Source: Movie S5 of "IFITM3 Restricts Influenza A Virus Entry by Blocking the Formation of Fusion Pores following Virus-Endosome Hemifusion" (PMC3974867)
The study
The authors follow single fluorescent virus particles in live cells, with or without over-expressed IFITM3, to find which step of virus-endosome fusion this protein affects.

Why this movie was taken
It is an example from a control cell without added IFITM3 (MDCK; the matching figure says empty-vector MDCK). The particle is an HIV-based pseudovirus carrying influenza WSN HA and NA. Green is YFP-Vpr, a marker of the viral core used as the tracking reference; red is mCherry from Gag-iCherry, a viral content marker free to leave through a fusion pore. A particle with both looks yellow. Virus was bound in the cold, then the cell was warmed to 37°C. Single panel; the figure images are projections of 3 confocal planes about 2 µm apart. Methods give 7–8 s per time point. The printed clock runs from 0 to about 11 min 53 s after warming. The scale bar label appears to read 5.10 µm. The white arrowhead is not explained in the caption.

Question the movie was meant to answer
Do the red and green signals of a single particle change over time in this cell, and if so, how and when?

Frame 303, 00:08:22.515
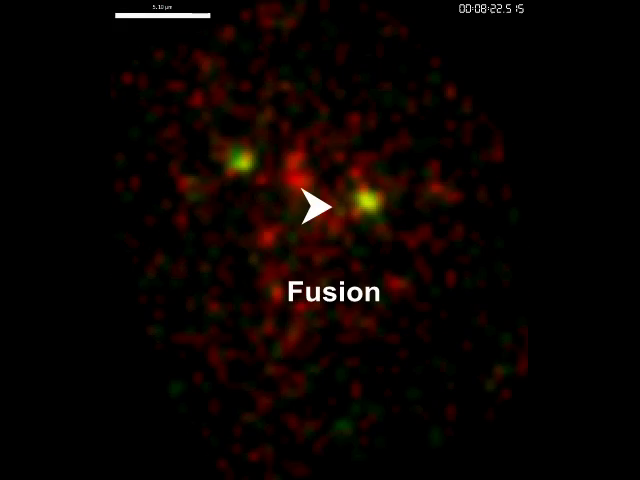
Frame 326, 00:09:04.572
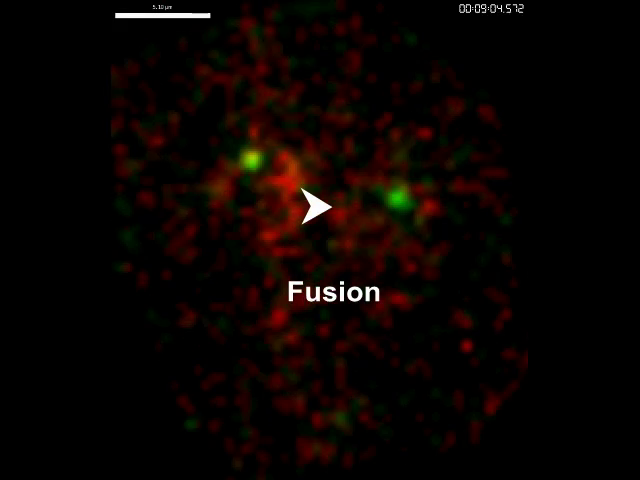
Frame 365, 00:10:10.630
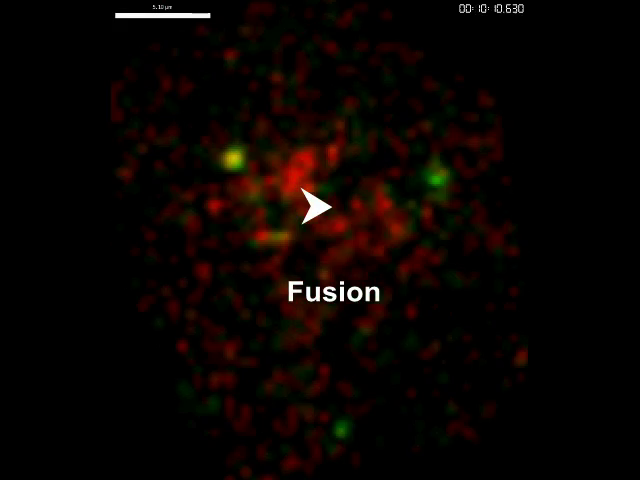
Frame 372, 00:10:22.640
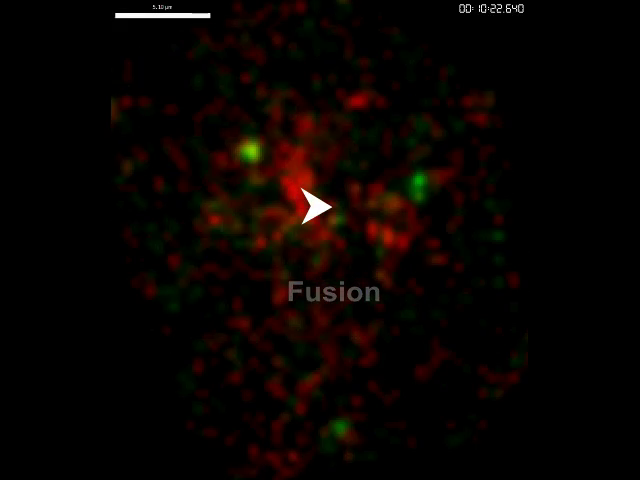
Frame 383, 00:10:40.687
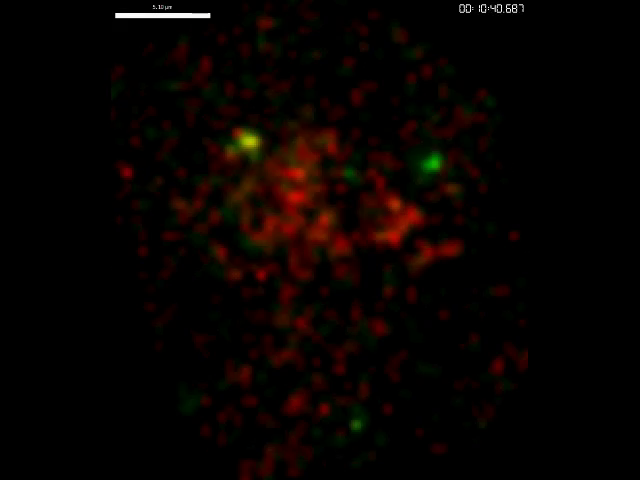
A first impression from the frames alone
The particle is parked until it releases its contents, then starts long-range outward movement almost at once. Seen: the core stays within about 2 µm from about 3:52 to 8:40. It loses mCherry between 8:40 and 8:52 and makes a step of more than 1 µm in that same window. By 11:28 it lies roughly 5 µm from its 8:22 position, back toward its edge of entry, with pauses and one reversal. The notes describe the outward motion but not how closely the change in motility follows release. Established: endosomes move both ways on microtubules and HIV cores can engage motors. Inference: fusion may have changed the carrier's motor balance, or freed the core from a tethered endosome so that it moves on its own. Coincidence in a single particle remains possible.

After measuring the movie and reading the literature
Virus core starts moving when its contents escape
A virus particle that had stayed in one spot inside the cell for about five minutes began travelling back toward the cell edge at about the moment it lost its contents, and a particle in a second movie also became mobile then, but two chosen examples cannot show that one causes the other, and the same laboratory had already reported the effect for a different virus.

What these movies cannot test comes first: no endosome membrane or microtubule is labelled, and only two content-release particles are available, both chosen by the authors. Cause and mechanism are therefore untested.

Seen, in one particle: a pseudovirus carrying influenza HA moves inward for about 3.5 minutes, then stays within 1.7 x 1.3 µm from 3:35 to 8:47. Its red content marker falls at 8:47-8:53 while the green core marker persists. The core steps 1.0 µm in that interval and continues, with reversals, to lie 5.4 µm away at 11:28. The observation is confirmed. It is not drift, nor only poor tracking of a dimmer spot, since steps in bright frames also exceed parked steps. A hinge fit puts outward onset at 8:25, interval 8:05-8:49, so motion may begin slightly before release. The particle was also as mobile before parking, and the fusion time ranks only 7-37 among 66-100 possible times. Alone it is weak evidence.

Movie S4, in another cell line, repeats the switch. That particle was almost still for five minutes, lost red at 15:28, had jumped 2.3 µm by 15:44 and stayed mobile. So the coincidence holds in 2 of 2 content-release movies, with a joint chance of 0.009-0.043 depending on window. Against specificity, 2 of 3 dim non-fusing neighbours in S4 also took larger steps afterwards, one of them while fading. In 2 of 2 trackable lipid-mixing movies, S1 and S2, steps fell rather than rose; these use a different virus and label. S3 could not be tracked before dequenching, and my earlier S3 number is withdrawn.

The likeliest reading, about 50%, is release of the core from a slow endosome. The same laboratory demonstrated that in 2012 for another envelope, with the endosome membrane labelled (PMC3349758). Coincidence or a general rise in motility is the main rival, about 30%. A motor switch on an intact endosome is possible but has no specific support. The outward direction does not generalise: S4 moves toward the perinuclear mass. MSD exponents near 1 do not demonstrate motor transport.

The source paper shows the displaced particle in Fig. 4C but plots only intensity, and passages found do not discuss motility. Figure and movie scale bars disagree by about 1.4-fold, so distances are uncertain. Late green fading fits loss of YFP-Vpr from cores.

Verdict: a real event, possibly a new case of a known effect, in two selected examples.

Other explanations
1. Coincidence with ordinary endosome motion, or a general rise in motility, about 30%. For: S5 ran equally fast before parking; S5 ranks 7-37 of 66-100; 2 of 3 S4 neighbours also sped up; the authors picked the examples. Against: 2 of 2 movies, joint chance 0.009-0.043; S5 neighbour did not follow.

2. Fusion alters motors on an intact carrier endosome with the core still attached, about 12%. For: later S5 motion is within endosome range. Against: no specific evidence; in PMC3349758 the recipient endosome's motion did not change.

3. Artefact or selection, about 8%. For: a dim green spot tracks poorly after 10:10. Against: bright-frame steps still differ; background does not move with the particle; synthetic-spot median error below 0.01 µm, though 95th percentile reaches 0.61 µm at reduced brightness.

4. Red and green were two objects that parted: unlikely, no bright red spot remains at the site.

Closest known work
Nearest: PMC3349758 (opened), same laboratory, 2012, ASLV-enveloped pseudovirus in CV-1 cells after NH4Cl arrest. Same: particles in endosomes are restricted; on separation from the DiD-marked endosome the MSD slope rises abruptly, slope near 1, and cores travel 5-11 µm from the endosome. Differs: Env, cells, Gag-GFP sub-viral particles, synchronised fusion, and a membrane label that proves separation. Left as new: the timing in 2 influenza-HA pseudovirus particles without arrest, and 1 outward journey.

PMC4625717 (opened in part): YFP-Vpr gradually leaves post-fusion cores; fits late green fading. No core motility switch in passages read.

PMC6347298 (opened in part): influenza pseudovirus fusion with 3D tracks before and after fusion; no motility-switch analysis in passages read.

PMC4065388 (opened in part): fusion in Rab-labelled endosomes; says post-fusion transport of cores to the nuclear membrane is efficient.

Abstracts only: PMC12175901 (HIV-1 capsid binds dynein), PMC4915687 (KIF5B in HIV-1 infection), PMC5983873 (two-way adenovirus capsid motion).

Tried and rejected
- Stage or cell motion: background shift too small; S5 neighbour does not follow.
- Repeated frames inflating pauses: one frame used per time point.
- Dimming causing larger steps: bright-frame subset still differs.
- Red object left behind: not found.
- Greedy-tracker error: global path method gives the same path.
- General outward bias: rejected, S4 goes inward.
- Specificity to the fusing particle in S4: not established, 2 of 3 dim neighbours also sped up.
- Switch at hemifusion: not seen in S1 or S2. My earlier S3 figure is withdrawn: the track was pinned to the search-box edge, and the repeat also followed the wrong spot before dequenching.

